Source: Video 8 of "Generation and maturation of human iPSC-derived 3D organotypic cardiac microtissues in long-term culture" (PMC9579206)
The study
The authors differentiate human induced pluripotent stem cells towards the cardiac lineage as a 2D monolayer, dissociate them on day 15 and let them aggregate without a scaffold in low-attachment wells. The resulting microtissues (hOCMTs) are kept for weeks to months and examined for cell types, structure, metabolism and drug responses.

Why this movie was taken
It belongs to the cardioactive drug test on day 50. It shows an hOCMT after the maximum dose, 1 µM, of verapamil, a calcium channel blocker; companion videos show the no-drug condition, untreated controls and isoproterenol. Drug incubation before filming was 10 min (methods) or 15–20 min (results). It is a single greyscale transmitted-light view on a confocal microscope at 37 °C, with no fluorescent marker. The methods give recordings equivalent to 60 fps for 15 s; no clock is printed. Scale bar 200 µm. Which of the two iPSC lines was used here is not stated.

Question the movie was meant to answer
What contractile activity, if any, does the microtissue show in this dose of verapamil?

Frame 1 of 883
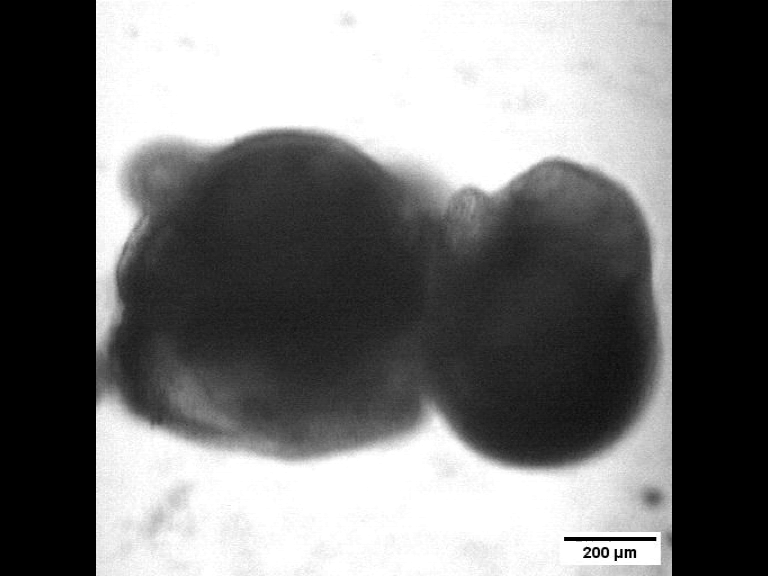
The tissue is a day-50 cardiac microtissue self-assembled from iPSC-derived cells, about 1.2 mm long and made of two broad lobes joined at a wide waist, perhaps from aggregates that fused. Cells are packed too deeply for much light to pass, so the lobes look nearly opaque. Only thinner regions transmit light: the small bud in the cleft between the lobes, the cap of the smaller lobe and parts of the larger lobe's margin. Cell types cannot be told apart here.

In such tissues, spontaneously depolarising cardiomyocytes normally set the rhythm and gap junctions spread each action potential. L-type channels then admit calcium, which triggers further release from the sarcoplasmic reticulum and lets myosin pull on actin. iPSC-derived cardiomyocytes are usually immature, with few T-tubules, and depend heavily on that entry. Verapamil blocks it, so it should weaken each contraction and, where pacemaking or conduction relies on calcium current, slow or stop the beat.

The drug has already acted for 10 to 20 minutes, so this is a treated state, not a baseline. The tissue is intact, with smooth, continuous edges and no obvious disintegration, but one frame cannot separate arrest from the relaxed phase between beats. Rhythmic displacement of the outline or bud would reveal surviving contraction.

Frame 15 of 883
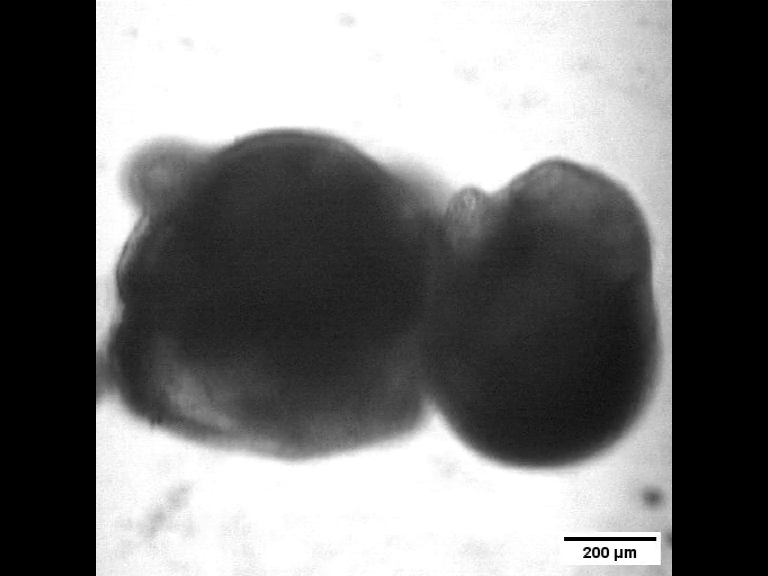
The tissue stays mechanically quiet over this first quarter-second (14 frames, about 0.23 s at 60 fps). The outer margins of both lobes, the waist and the cleft bud hold their positions, with no coordinated shortening and no recoil. The slightly crisper texture in the bud and the smaller lobe's cap comes without a matching shift of their edges, and nearby debris sharpens too, so it is better read as an image-quality change than as cells contracting.

This fits verapamil holding calcium entry too low to drive visible shortening, but it does not yet show arrest. Spontaneously beating iPSC-derived cardiac tissues commonly rest for a second or more between beats, so this could simply be diastole. Weak twitches deep in the opaque lobes, or movement along the viewing axis, could also go unseen. Stillness lasting many seconds would be stronger evidence.

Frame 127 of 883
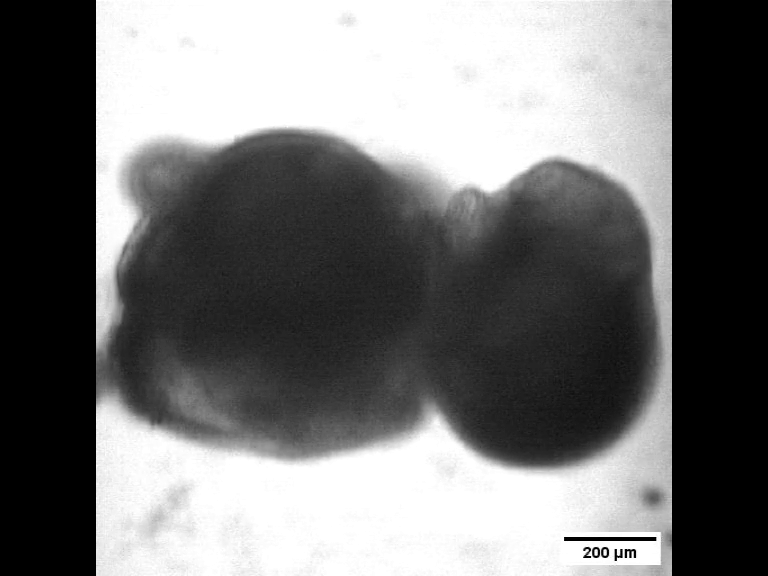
The microtissue shows no beat over this further 1.9 s, about 2.1 s into the recording: the cap of the smaller lobe, the cleft bud and the waist between the lobes hold their positions throughout to within about half a micrometre, so the slight changes in bud texture are only flicker.

This pause is already longer than the tissue's own cycle. In the companion no-drug recording, what appears to be the same microtissue, turned but recognisable by its two lobes, bud and pale cap, beats every 1.7 s (about 35 per minute). Each twitch lasts a few tenths of a second and moves the smaller lobe's free edge by roughly 15 µm. A beat of that rhythm and strength should therefore have appeared by now; a slower rhythm remains possible.

If the quiet is due to verapamil, L-type block is probably either preventing action potentials from starting or spreading, or leaving them with too little calcium entry to trigger useful release from the sarcoplasmic reticulum. Stillness alone cannot tell electrical arrest from excitation without contraction.

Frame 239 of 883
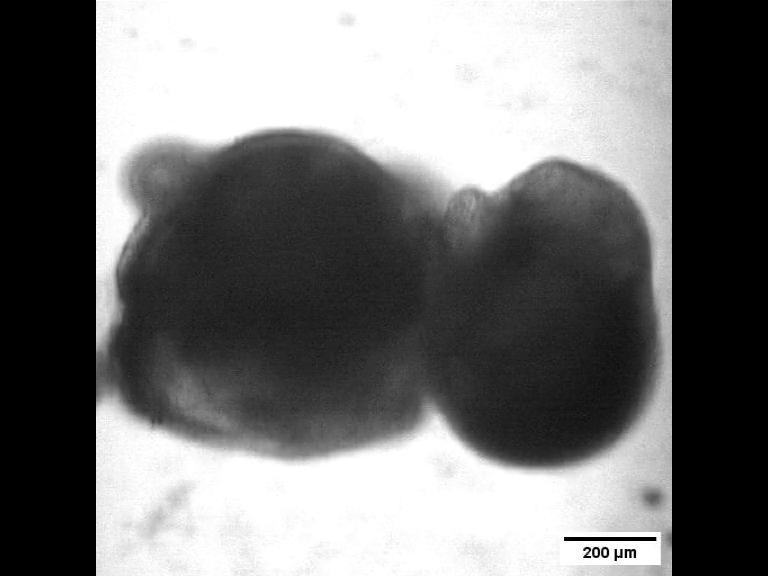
The microtissue remains mechanically quiet for another 1.9 s, now about 4 s into the recording. The smaller lobe's rounded margin, the notch at the waist and the cleft bud neither draw inward nor spring back, and the faint changes inside the dark tissue are only flicker.

Both lobes are still, so neither keeps a visible rhythm of its own. In the no-drug recording the two lobes move nearly together at every beat, the smaller lobe's free edge by roughly 15 µm and the larger lobe's margin by only a few micrometres, which could be partly passive tugging. The lobe with the vigorous movement has therefore fallen silent too. If verapamil had only cut conduction across the waist, the side holding the pacemaker should still twitch, so it probably acts on pacemaking or on contraction itself. The outline does not tighten measurably either, which gives no sign of a developing contracture from calcium overload.

At its earlier rate the tissue would have beaten about twice by now. A much slower rhythm remains possible.

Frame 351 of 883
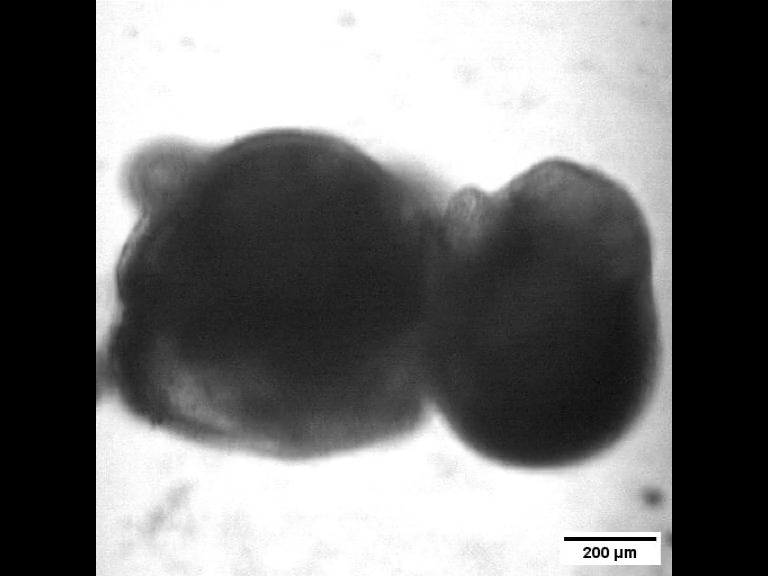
The microtissue stays mechanically quiet for another 1.9 s, to about 5.8 s. The larger lobe's thin lower margin, where light passes and a small local twitch should show best, keeps its edge and its paler inner patch in place; the slight changes in texture come and go without displacement. So neither a whole-tissue beat nor a visible twitch confined to this margin appears.

The pause now spans more than three of the tissue's no-drug cycles, so its earlier rhythm has clearly not continued at visible strength. In other cardiac preparations verapamil binds L-type channels best when they are open or inactivated, and block partly relaxes during rest. A pacemaker only marginally suppressed might therefore recover and produce an escape beat after a pause. None is seen yet, which would fit firmer suppression. The untreated control tissue also still beats when filmed again, so handling and time alone are a less likely cause than the drug.

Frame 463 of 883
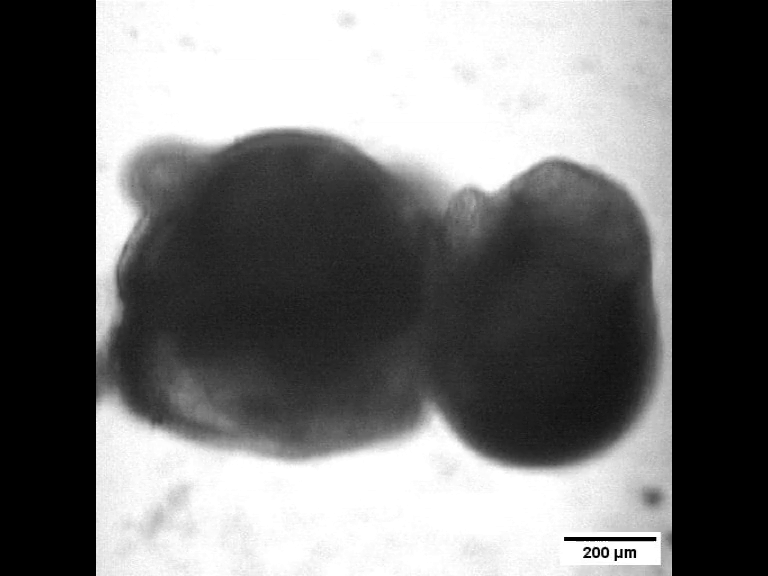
The microtissue stays mechanically quiet for another 1.9 s, to about 7.7 s, just past halfway through the recording. The cleft bud, the paler cap of the smaller lobe and its outer flank neither shift toward the dense core nor spring back, and the changing grain inside the lobe is only flicker. No escape beat is seen, so any remaining visible rhythm is very slow or irregular.

This fits sustained L-type block, with too little calcium reaching the myofilaments for troponin to switch on actin–myosin cycling. Stillness alone could also come from a tissue that was always quiescent or had no viable cardiomyocytes, but the no-drug recording argues against both: what appears to be this same tissue was beating regularly, so it held working pacemaker and contractile cells before treatment. Damage since then is harder to exclude. Beating that returned after washout would separate reversible block from injury.

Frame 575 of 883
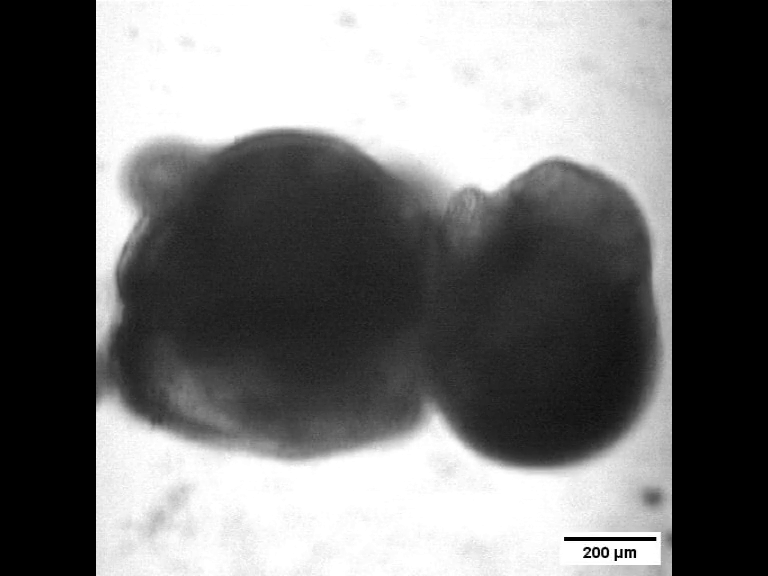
The microtissue stays mechanically quiet for another 1.9 s, to about 9.6 s. The larger lobe's scalloped outer flank and the paler strip inside its thin margin keep their shape and spacing, so cells there neither shorten together nor pull on their neighbours; the slight texture changes are only flicker.

A complete loss of visible shortening is a strong effect for this dose, but not an unusual one. In ring-shaped tissues of human iPSC-derived cardiomyocytes, verapamil halves contraction at about 0.7 µM and stops it only at 10 µM [PMC11001295], which would predict partial weakening at 1 µM. In a multicentre comparison, however, some iPSC-derived tissues and monolayers went quiescent at 0.1 to 1 µM [PMC7357169]. This tissue behaves like the more sensitive group, probably because it relies heavily on L-type current for pacemaking, for calcium release or for both. Frequent beats weak enough to move the edges by only a fraction of a micrometre could still persist; calcium or voltage imaging would be needed to tell whether the cells are still firing.

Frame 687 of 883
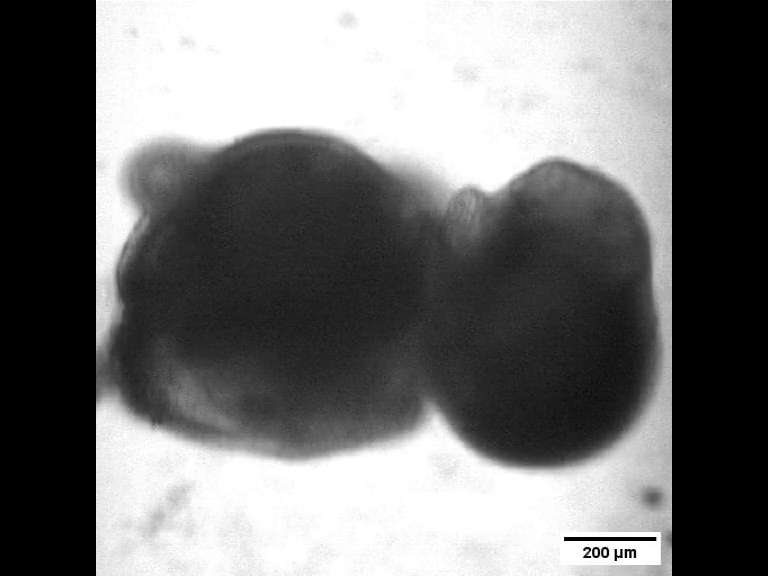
The microtissue remains mechanically quiet for another 1.9 s, to about 11.4 s. The smaller lobe's cap, the cleft bud and the junction between the lobes show no inward pull or recoil; the fine streaks in the bud only sharpen and fade as the image flickers.

The longer silence strengthens the case against a visible slow rhythm, but does not show why the cells are quiet. Verapamil blocks hERG potassium channels about as potently as L-type channels in other preparations, with half-block near 0.3 and 0.4 µM [PMC12640937], so at 1 µM both should be substantially blocked. Losing the hERG repolarising current would tend to prolong action potentials, while L-type block shortens them; in iPSC-derived cardiomyocytes the shortening wins [PMC12640937]. Less calcium would then enter through fewer open channels and for a shorter time, so contraction could fail even where electrical activity continues, though this movie cannot test that.

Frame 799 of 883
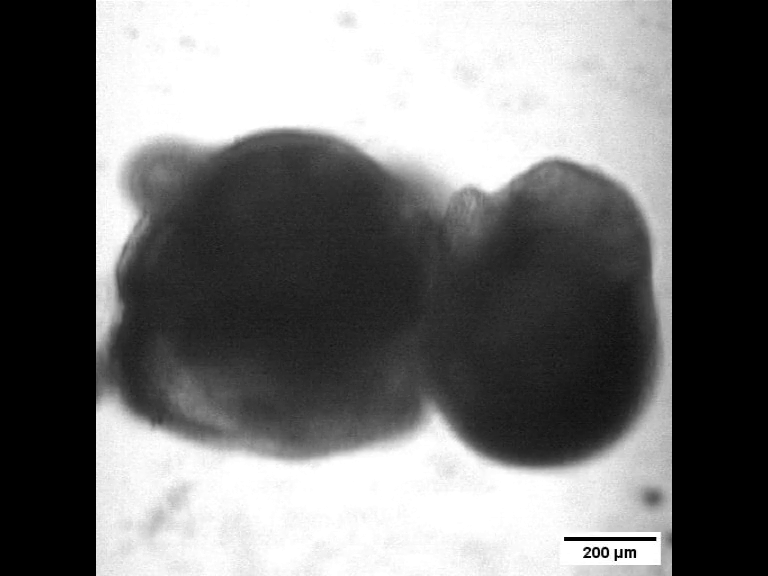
The microtissue stays mechanically quiet for another 1.9 s, to about 13.3 s. The larger lobe's folded flank, the paler region inside its lower margin and the small notch on that edge keep their spacing, while the texture inside only flickers.

The margin also informs on cells too deep to see. Verapamil reaches surface cells first, and these lobes are roughly 300 µm in radius. A small molecule should probably diffuse that far within the 10–20 min incubation, although verapamil is lipophilic and binding to outer cells could slow its entry. If a sizeable core were still contracting strongly, it should tug on the attached rim; in the no-drug recording the rim moves by several micrometres or more at each beat, yet no such pull is seen here. Suppression therefore probably extends beyond the surface, to whatever depth held contracting cells before treatment. A hypoxic or cell-poor core would have contributed little to begin with. Small, mechanically buffered contractions remain possible.

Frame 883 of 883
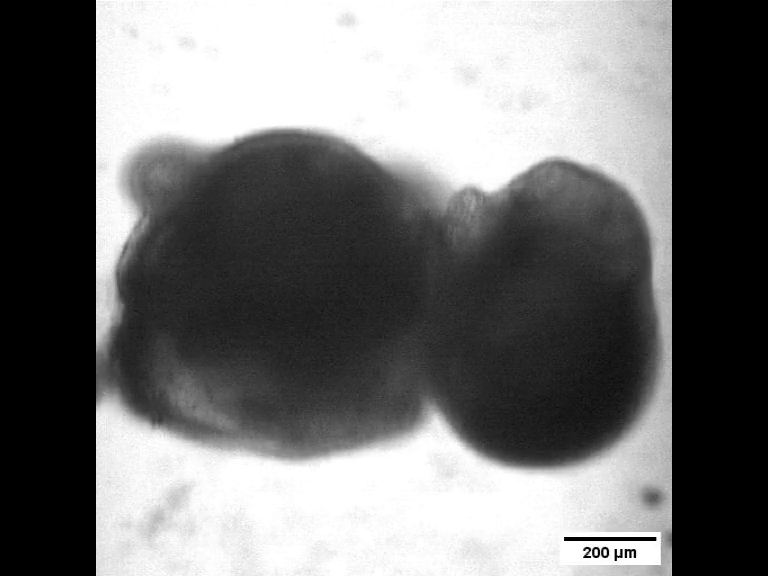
The microtissue ends the recording as it began, mechanically quiet: over this last 1.4 s, to about 14.7 s, the cleft bud, the smaller lobe's cap and the waist show no inward pull or recoil. Across the whole movie, the answer to the question is no detectable contraction in 1 µM verapamil, and no slow tightening or loosening of the lobes beyond the small drift also seen in the no-drug recording.

The contrast with that recording is large. Over the same time what appears to be this tissue beat eight full times without the drug, its smaller lobe's free edge moving roughly 15 µm; here any coordinated movement stays below about half a micrometre. The likeliest cause is L-type block leaving too little calcium to trigger sarcoplasmic reticulum release, so the myofilaments stay relaxed.

The before-and-after comparison, with an untreated tissue that kept beating, makes the drug the probable cause, although each condition is one tissue. Whether its cells still fire electrically, or would resume beating after washout, remains open.

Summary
In cardiac tissue like this, pacemaking cardiomyocytes normally start each action potential and gap junctions spread it. Calcium entering through L-type channels then triggers sarcoplasmic reticulum release, and calcium binding to troponin lets myosin pull on actin. Verapamil blocks the calcium entry step and, where pacemaking depends on calcium current, can also stop the beat.

The day-50 microtissue was already treated at 0 s (frame 1), with two broad lobes, a waist and a small cleft bud. It stayed mechanically quiet at 2.1 s (frame 127), 7.7 s (frame 463), 11.4 s (frame 687) and 14.7 s (frame 883). Neither lobe shortened or recoiled, and the outline showed no slow tightening that would suggest contracture. Small texture changes came without matching edge movement, so they are better read as image flicker. In the companion no-drug recording, what appears to be the same tissue beats every 1.7 s (about 35 per minute), and its smaller lobe's free edge moves roughly 15 µm each time.

The likeliest explanation is that verapamil leaves too little calcium entry to drive contraction. The movie shows neither calcium nor voltage, so excitation failure and excitation without contraction remain indistinguishable.

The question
The microtissue shows no detectable contractile activity in 1 µM verapamil over about 14.7 s. The movie answers this clearly for visible beating: followed through the whole recording at about 30 moments per second, no coordinated edge movement exceeds about half a micrometre, where the no-drug recording shows eight full beats. The earlier rhythm has stopped or lost nearly all its mechanical output. Complete silence is more than the partial weakening expected from rings of human iPSC-derived cardiomyocytes, half-inhibited near 0.7 µM and stopped at 10 µM [PMC11001295], but matches preparations that went quiescent at 0.1 to 1 µM [PMC7357169].

It answers only partly whether contraction is abolished. Shortening of a fraction of a micrometre, movement along the viewing axis or weak activity in the opaque lobes could be missed, as could beats separated by more than the recording. The before-and-after pair makes verapamil the probable cause, and the untreated control tissue still beats when filmed again. These are single tissues, and washout would be needed to separate reversible block from damage.

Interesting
The two lobes meet at a wide waist, perhaps because separate aggregates fused; uneven growth could also produce this. Fusion is a moderately confident guess. In the no-drug recording the lobes move nearly together at each beat, the smaller far more than the larger, which fits electrical coupling but also passive pulling of one lobe by the other. Differently labelled aggregates would test fusion; connexin-43 staining and calcium mapping across the waist, before drug or after washout, would test coupling.

The cleft bud, smaller lobe's cap and a rounded outgrowth on the larger lobe transmit more light than the lobes. They may be thinner, looser or fluid-containing regions, possibly rich in non-cardiomyocytes. Confidence is high that they transmit more light, low about their composition. Sections stained for troponin T, vimentin and epithelial or endothelial markers would distinguish these.

The lobes are several hundred micrometres thick, so their cores may receive little oxygen and contribute little force. This is plausible from diffusion limits, but not shown. It cannot explain the silence, because the tissue beat strongly without the drug, but it could mean that only an outer layer did the work verapamil has stopped. Hypoxia and cell-death probes with troponin T staining would test it.

